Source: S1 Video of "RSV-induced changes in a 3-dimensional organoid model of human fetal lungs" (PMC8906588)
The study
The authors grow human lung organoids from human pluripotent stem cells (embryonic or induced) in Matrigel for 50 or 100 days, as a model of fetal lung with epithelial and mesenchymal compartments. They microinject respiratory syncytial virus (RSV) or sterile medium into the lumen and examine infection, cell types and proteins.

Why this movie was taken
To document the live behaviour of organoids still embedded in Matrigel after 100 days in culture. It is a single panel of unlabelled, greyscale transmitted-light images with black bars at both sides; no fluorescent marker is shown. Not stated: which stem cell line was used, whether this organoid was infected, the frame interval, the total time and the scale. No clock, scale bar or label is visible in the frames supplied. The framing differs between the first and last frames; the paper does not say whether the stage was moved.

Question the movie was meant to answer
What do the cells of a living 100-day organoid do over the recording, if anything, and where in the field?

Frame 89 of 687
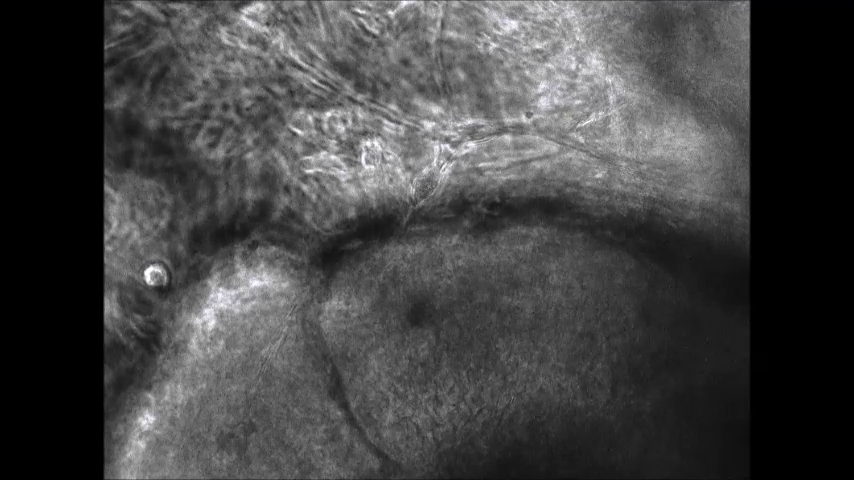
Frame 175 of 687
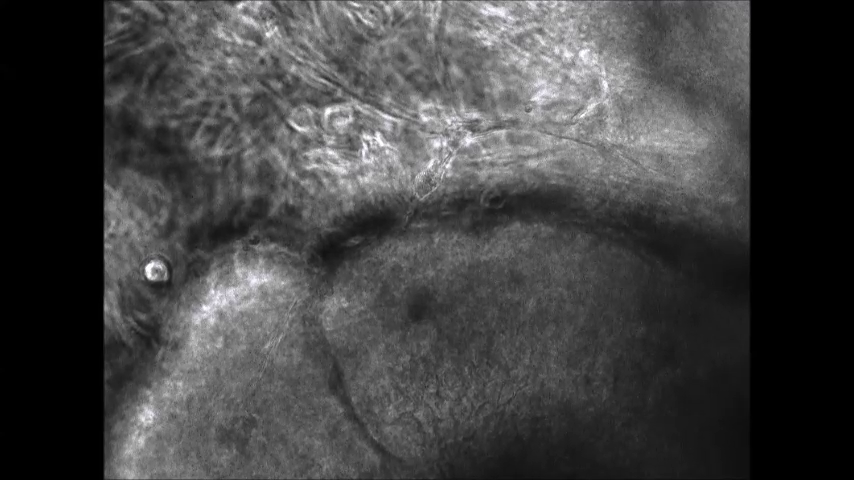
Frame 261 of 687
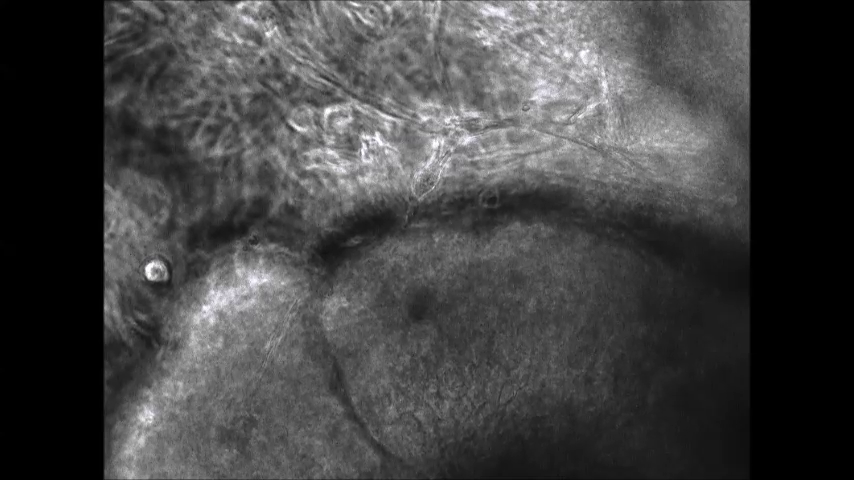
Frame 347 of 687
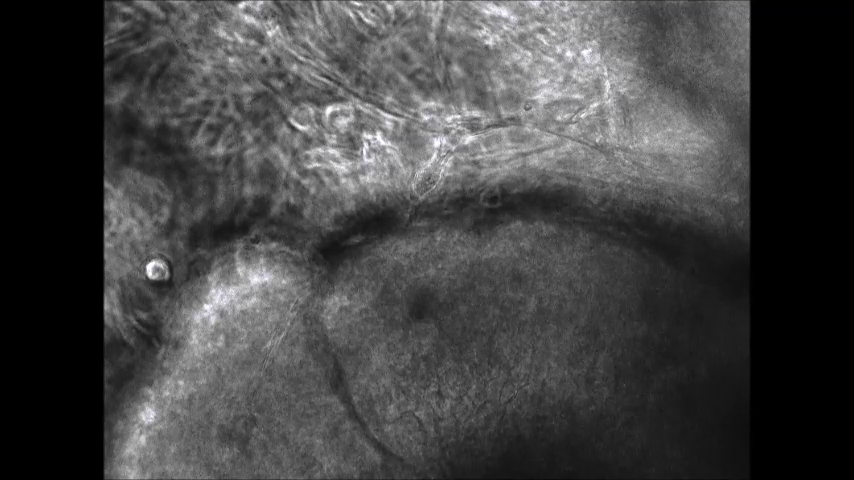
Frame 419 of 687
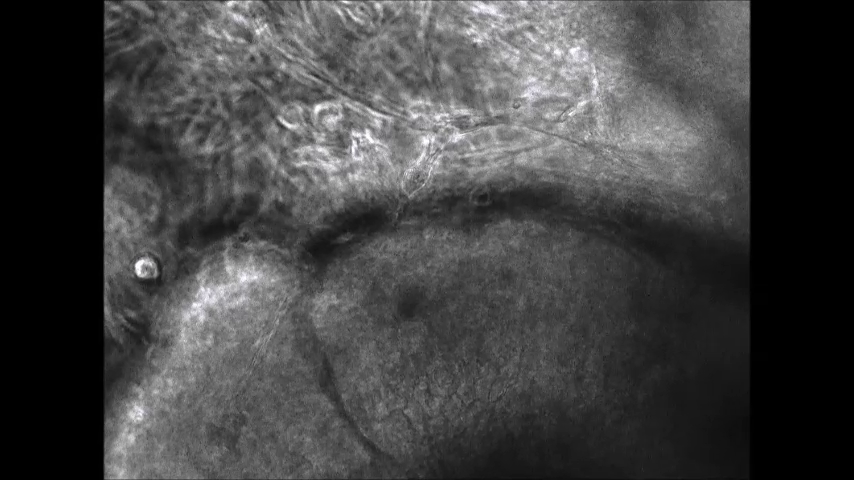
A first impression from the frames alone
The far tissue moves in opposite directions in the strong and the small pulls. Seen: in the pulls starting near frames 79 and 277, the dim tissue beyond the strand moves most and goes toward the larger lobe, and the dark spot and isolated sphere also shift. In the smaller pulls (onsets near 157, 213, 377, 493, 563, 639), the strand slides toward the wedge while the dim tissue or far mass edges away from the larger lobe and the dark spot barely moves. Known: fetal airway smooth muscle contracts spontaneously. Inference: a reversed displacement is hard to explain by one contractile source working at two strengths. Two differently placed or oriented bands, sometimes recruited separately, fit better.

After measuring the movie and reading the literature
One lung organoid shows distinct kinds of twitch
In one lab-grown human lung organoid, both strong twitches moved neighbouring tissue toward the large lobe while all six weak twitches moved it slightly away, so the twitches are probably not one contracting patch working at two strengths.

Limits first: this is one organoid, one focal plane and two strong pulls. Three-dimensional motion, calcium and muscle identity could not be tested. One control was poor: a strong displacement imposed in a single step was underestimated in the outer far tissue, though its direction was right, so strong-pull sizes there are approximate.

What is seen is nonetheless consistent. In both strong pulls (2 of 2, starting near frames 79 and 277) the far tissue moves about 6-7 px toward the large lobe, and strand, lobe and sphere move as well. In all small pulls (6 of 6, three shots) the strand slides toward the wedge while the far tissue edges 0.2-0.8 px away from the lobe, against quiet variation of 0.09 px. The first reader's 'opposite directions' needs narrowing: only the toward/away component reverses, and sideways motion is rightward in both. The small shift is too slight to see by eye in kymographs.

Is this one patch pulling harder or softer? Two tests say probably not. When the strand has moved the same distance, about 1.2 px, the far tissue goes toward the lobe in 14 of 14 strong-pull frames, in rise and decay, and away in 29 of 29 small-pull frames. And the rim under the strand stretches along its length in 2 of 2 strong pulls but shortens in 6 of 6 small ones, at every box position tried. Strong and small fields resemble each other only weakly (0.25-0.31), while each kind repeats itself (0.99; 0.70-0.90).

Some measurements pull the other way. The rim thins across its width in both kinds, so the rim site may also be active in strong pulls. The strong field, with a whole-view shift, fits 89% of one small-pull frame, probably through drift. Texture around the strand changes in strong pulls, so some depth motion is likely, although flat tilt explains only half of the strong and under a quarter of the small movement.

The best-supported reading is a local rim site plus a stronger source at or beyond the right edge, about 70% likely. A single sheet recruited variably remains possible. That the sites are bands of smooth muscle is untested.

The source paper reports spontaneous peripheral contraction in this video and nothing about direction or strain in its text or six figures. Uncoordinated early lung peristalsis and separate rhythms in gut organoids are known. What is left as new is modest: distinct twitch patterns within one 100-day lung organoid.

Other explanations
1) One linear source at two strengths: about 5%. Against: 14/14 versus 29/29 frames at matched strand shift, opposite along-rim strain in 2/2 versus 6/6 events, low field cosine. For: shared rim thinning and shared rightward strand motion.

2) One connected muscle sheet with variable recruitment or a nonlinear (buckling, history-dependent) response: about 15-18%. For: rim convergence in both kinds. Against: no intermediate pattern among 8 pulls. Cannot be excluded without calcium imaging.

3) Tilt, rotation or depth change as the whole cause of the reversal: about 5-7%, not directly testable in one focal plane. Against: affine motion explains 51-53% of strong and 15-24% of small fields; sphere and far sharpness change little. For: strand texture changes in strong pulls, mean strand sharpness rises about 7-10%, and the whole view shifts, so some depth motion is likely.

4) Stage knock, drift, refocus, compression: below 3%. Motion is non-uniform, repeats, and relaxes over about 40 frames; the slide and refocus were excluded. For: a whole-view shift starts both strong pulls.

5) Far tissue pushed or swivelled by rim contraction in small pulls rather than pulled by another source: quite possible; compatible with the best explanation.

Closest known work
Nearest: PMC8906588 (opened), same movie. Same: spontaneous contraction at the periphery. Left as new: distinct, repeatable motion patterns, with opposite far-tissue direction and opposite along-rim strain.

PMC4493131 (opened in passages): model of embryonic lung peristalsis, at first weak and uncoordinated, then a proximal-to-distal wave; fluid flow direction depends on degree of occlusion. Same: variable spontaneous fetal lung contraction. Differs: fluid in a tube, no organoid, no tissue reversal.

PMC12373395 (opened in passages): chick gut contractile organoids whose separate rhythms synchronise after fusion. Same: several contractile units. Differs: gut, calcium imaging.

PMC4370217 (opened in passages): origin of these lung organoids; smooth-muscle-actin tissue around airway-like epithelium; keyword search found no contraction described.

Searches 11, 12, 15, 16, 17, 21, 22, 28, 29, 30 returned nothing closer in open literature. The cited pacemaker and RSV airway-organoid papers (references 30 and 29) were not found or opened, so novelty is limited to what could be read.

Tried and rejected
Frame-difference signal: dominated by cuts, duplicate frames and compression. Single-source scaling: the strong field alone explains 95-100% near strong peaks, 76% at frame 115 in the decay, but 38% and 65% in two small pulls; 89% at frame 387, against my reading, though slow drift after the second strong pull and the fitted whole-view shift raise it. Affine tilt: not the full cause. Fixed-pattern pinning of dim regions: rejected. Strong-pull divergence at the upper right: not used; neighbouring windows disagree. Frames near 133: recovery from the first strong pull, not an event. A 0.3-0.5 px upward far motion just before both strong pulls is unexplained; the second coincides with a whole-view jerk.

